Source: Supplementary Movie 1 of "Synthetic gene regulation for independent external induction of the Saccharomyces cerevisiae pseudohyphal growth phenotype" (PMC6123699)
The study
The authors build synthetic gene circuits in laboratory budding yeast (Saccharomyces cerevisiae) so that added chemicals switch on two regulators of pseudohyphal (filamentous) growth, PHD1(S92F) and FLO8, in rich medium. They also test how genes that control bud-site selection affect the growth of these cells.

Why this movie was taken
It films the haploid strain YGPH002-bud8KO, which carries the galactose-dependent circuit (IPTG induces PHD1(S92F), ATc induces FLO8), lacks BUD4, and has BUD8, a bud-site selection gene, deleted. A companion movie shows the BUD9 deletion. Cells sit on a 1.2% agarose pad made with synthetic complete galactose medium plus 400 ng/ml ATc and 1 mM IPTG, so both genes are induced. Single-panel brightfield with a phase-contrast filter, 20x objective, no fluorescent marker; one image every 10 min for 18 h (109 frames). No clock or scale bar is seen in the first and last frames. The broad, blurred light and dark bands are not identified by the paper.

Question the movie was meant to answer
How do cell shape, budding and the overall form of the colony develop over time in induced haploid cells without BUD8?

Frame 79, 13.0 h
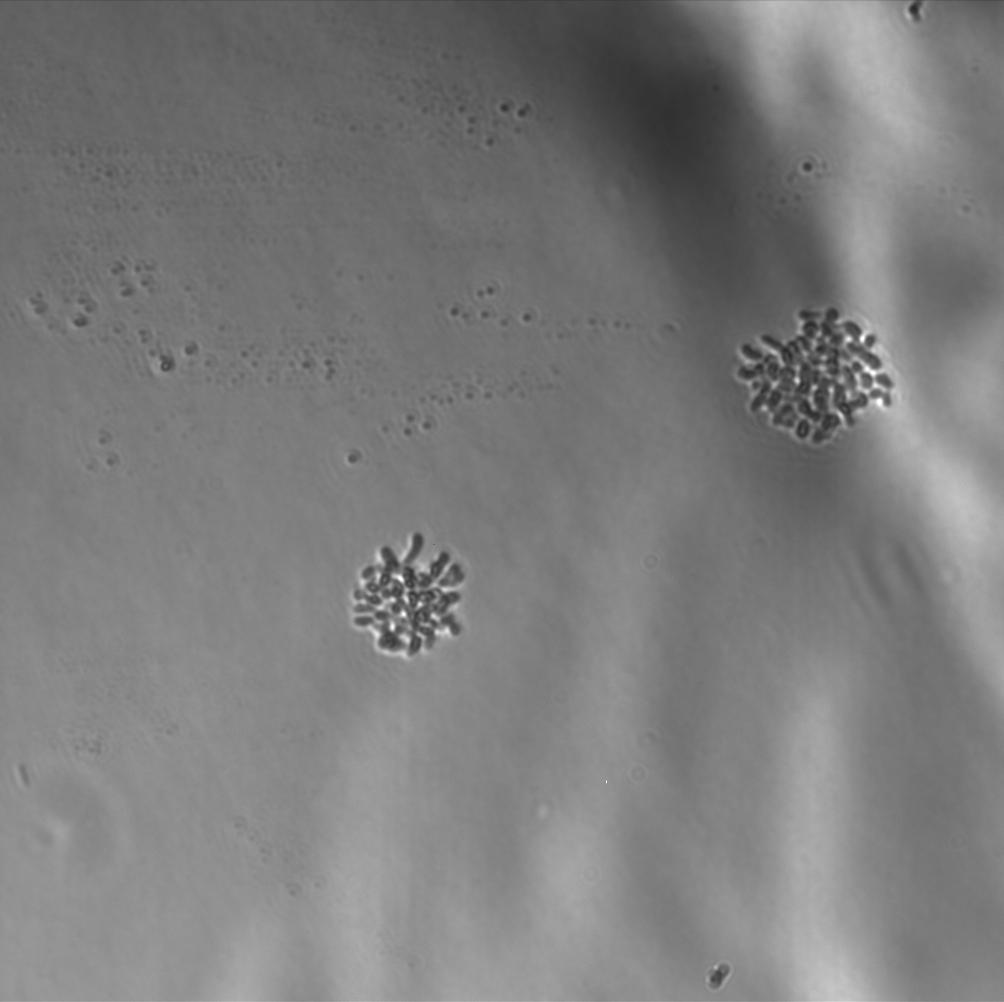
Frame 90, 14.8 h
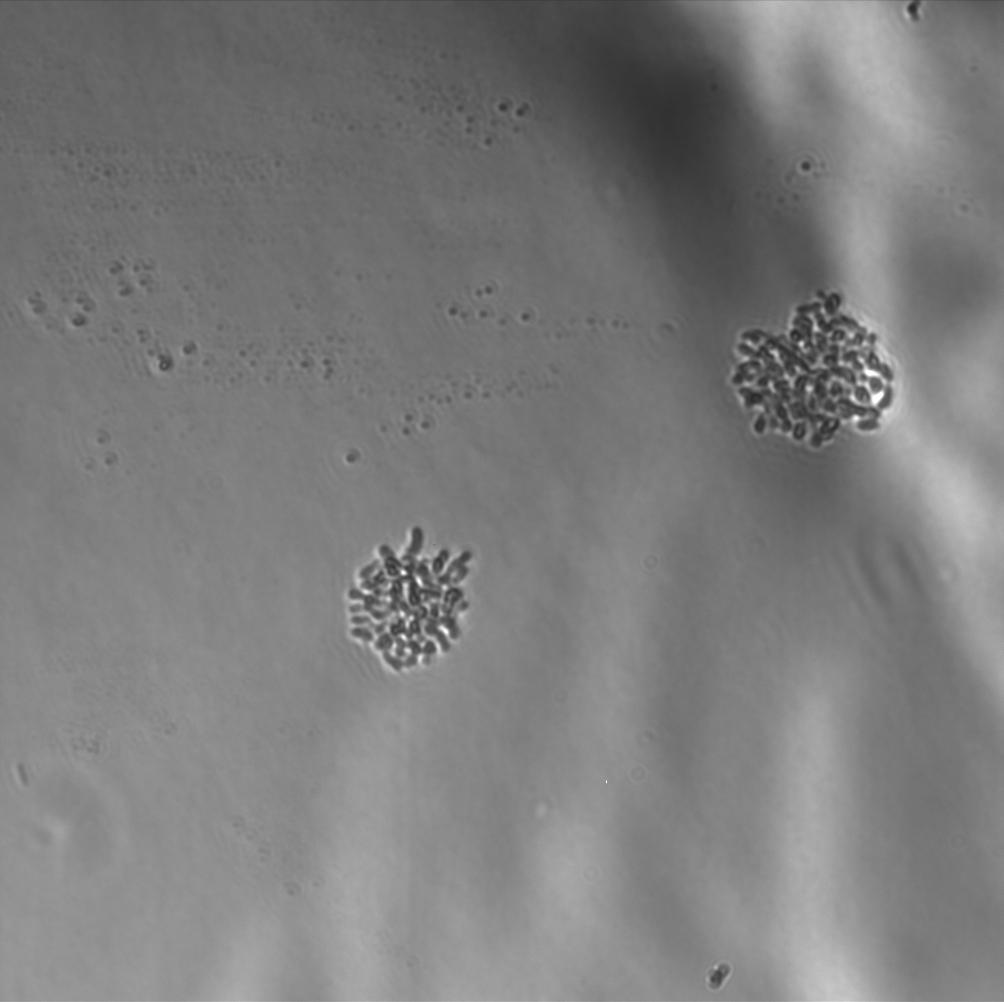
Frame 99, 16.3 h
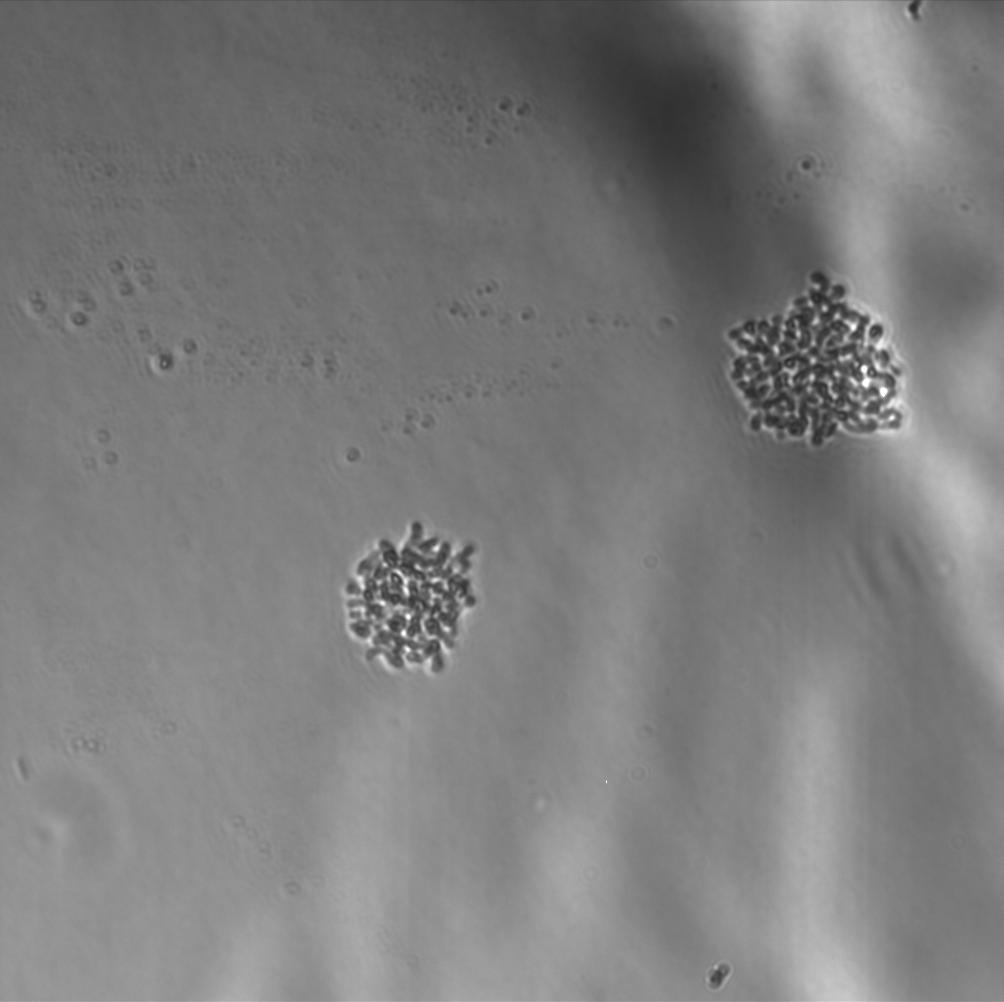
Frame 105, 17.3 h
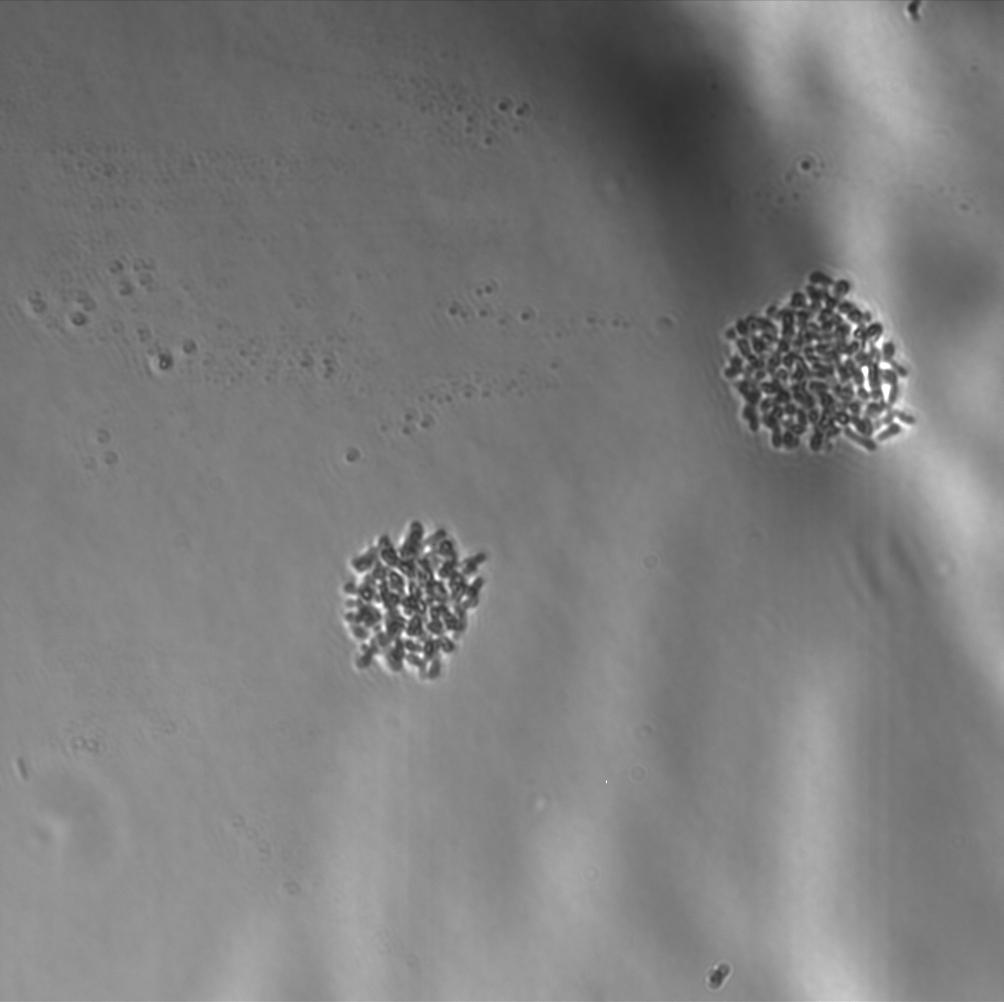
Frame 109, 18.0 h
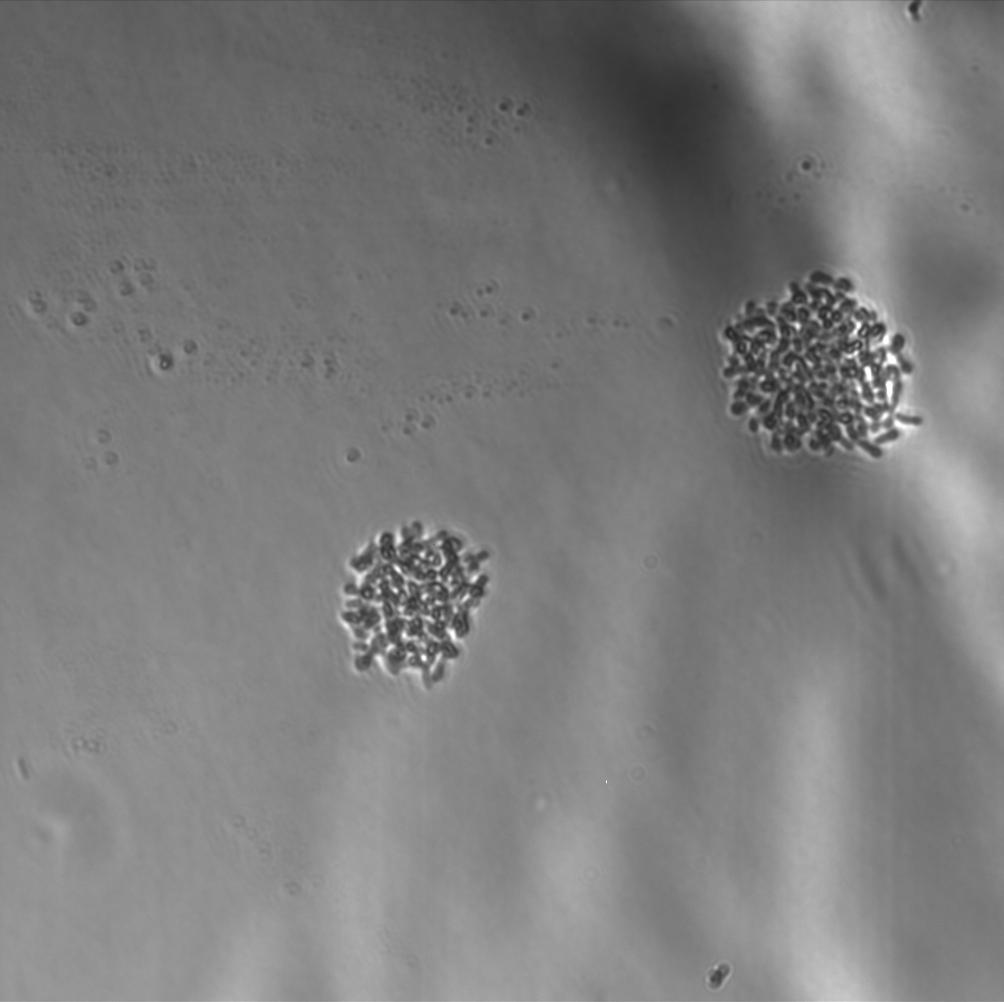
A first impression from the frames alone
Curved, bundled cells become a fan of straight splayed rods within about half an hour. Seen: at 16.3 h a rod-like tip lies along the cluster edge, at 16.8 h the corner looks curled and knobbly, and at 17.3 h several straight narrow rods point outward with gaps between them. The earlier long projection in the central cluster needed about two hours to double in length, so several rods are unlikely to have grown from nothing in 30 min. Inference: cells already elongated inside the crowded edge may have swung outward when a septum or adhesive contact gave way, or slid from an upper layer into focus. The fan would then come partly from mechanical release, not only from bud-site choice.

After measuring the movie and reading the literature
One of three yeast rods abruptly swung sideways
In a fan of three yeast rods that seemed to spring open in half an hour, two can be followed growing from small buds, one of those two later swung about 13 degrees in ten minutes as its base came away from its mother cell, and the third appeared too dimly to tell growth from sliding into view.

What could not be tested comes first: there is no neck or wall stain, no depth information and no adhesion mutant, so every statement about cause is inference. Three rods in one corner of one colony were followed.

The visual change is real: 16.3 h shows a compact knot and 17.3 h shows straight rods with gaps. It is not one bundle springing open. The middle rod began as a bud at about 15.5 h and had stopped extending by about 16.3 h. The upper rod began as a small bud at about 16.7 h and its tip advanced smoothly, 2.1 pixels per 10 min, to the end. That is growth from a small bud in two of three. Reference rods in the BUD9-deletion movie extend at 2.4-3 pixels, and one reached about 25 pixels in about 50 minutes.

The lower rod counts against a pure growth account. It appears faint and curved at 16.2-16.5 h, is straight by 17.0 h, and its tip moves about 6 pixels per 10 min between 16.5 and 16.8 h before slowing to about 1.8. Sliding out or coming into focus may explain part of it.

One of three rods swung. Between 16.8 and 17.0 h the finished middle rod turned from -12.3±1.3 to -25.3±1.6 degrees. Its base moved 5-6 pixels, its outer end under two, its mother about two. A bright gap opened where a dark neck had been. Its contrast also deepened, so a slight focus change accompanied the move, but debris sharpness and field position did not jump. Being levered without neck failure remains possible.

Such steps are rare but not unique. Among separated rods, 0 of 154 ten-minute steps in this movie and 4 of 595 in the BUD9-deletion movie reached 10 degrees; on viewing, one of the four looks like a true swing. The test under-samples crowded rods. The upper rod also turned, by 15 degrees in one step, but as a short stub where growth changes the angle. The motion is therefore not specific to loss of BUD8.

The source paper notes elongated cells with few outward filaments, and its Fig. 5a crops the central cluster only. Fig. 6c marks detached oval cells in another strain. The nearest opened result is scission of crowded snowflake yeast clusters. Seven searches found no report of this swing, which is weak evidence. It is an ordinary rearrangement, and a small caution that cell angle at a crowded edge is not purely a readout of bud-site choice.

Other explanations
(1) Mechanical release of pre-elongated bundled rods makes the whole fan: about 0.07. For: A straightens from a curve and B swings. Against: C grows smoothly from a small bud, and B grew as a bud an hour earlier. (2) B levered by its mother and A without neck failure: about 0.25. For: the mother moves 1,2 px the same way and A's tip passes below it in frames 100-104. Against: base moves more than twice as far and a gap opens. Untested without a neck stain. (3) Sliding from another layer into focus: about 0.1 for B (for: contrast deepens by about a third; against: traced sharply before and after), about 0.5 as part of A's appearance (dim at first, fast early advance, later darkening). (4) Stage drift or splice: below 0.02. (5) Release of Flo11 adhesion: cannot be told from neck loosening.

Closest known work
Nearest opened: PMC4309424 (passages read), snowflake yeast, where tension rises as clusters grow and crowded clusters undergo cell-cell scission. Same: bonds between attached yeast cells giving way under crowding. Different: another strain, three-dimensional clusters, loss of whole branches. What is left as new is only a frame-by-frame record of one rod swinging at a surface colony edge (plus one similar case in Movie 2). PMC6123699 (source; passages and Figs. 3, 5, 6): same strain and elongated edge cells, detached oval cells in Fig. 6c, no rod tracking. PMC4671653 (passages read): septin-defect pseudohyphae that fail to separate. PMC11620580 (passages read): filament model with set budding angles and tolerated overlap. PMC5697893 (passages read): colony model with adhesive and repulsive forces, no rod hinge in what was read. PMC8973578 (abstract opening only): bud reorientation in a trap.

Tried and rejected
Free capsule fit jumped to neighbouring cells for A and B; discarded. One display was clipped. The automatic displacement search (147 and 158 merged hits) mixed in blurred-band noise and matches sliding along growing rods, so it is not used as a rate; local re-run of the same patch match does recover B. The automatic rod-angle test only uses rods separated from neighbours, so crowded rods, and B itself at the step, are under-sampled; of its 4 large Movie 2 steps, one looks like a rod swing, one is an outline change on a still rod, one lies at the image edge, one is unclear. My earlier statement that no reference rod exceeds 3.5 deg held only for three hand-chosen rods. Central-cluster crops missed the long projection, so the two-hour doubling figure was not re-measured.

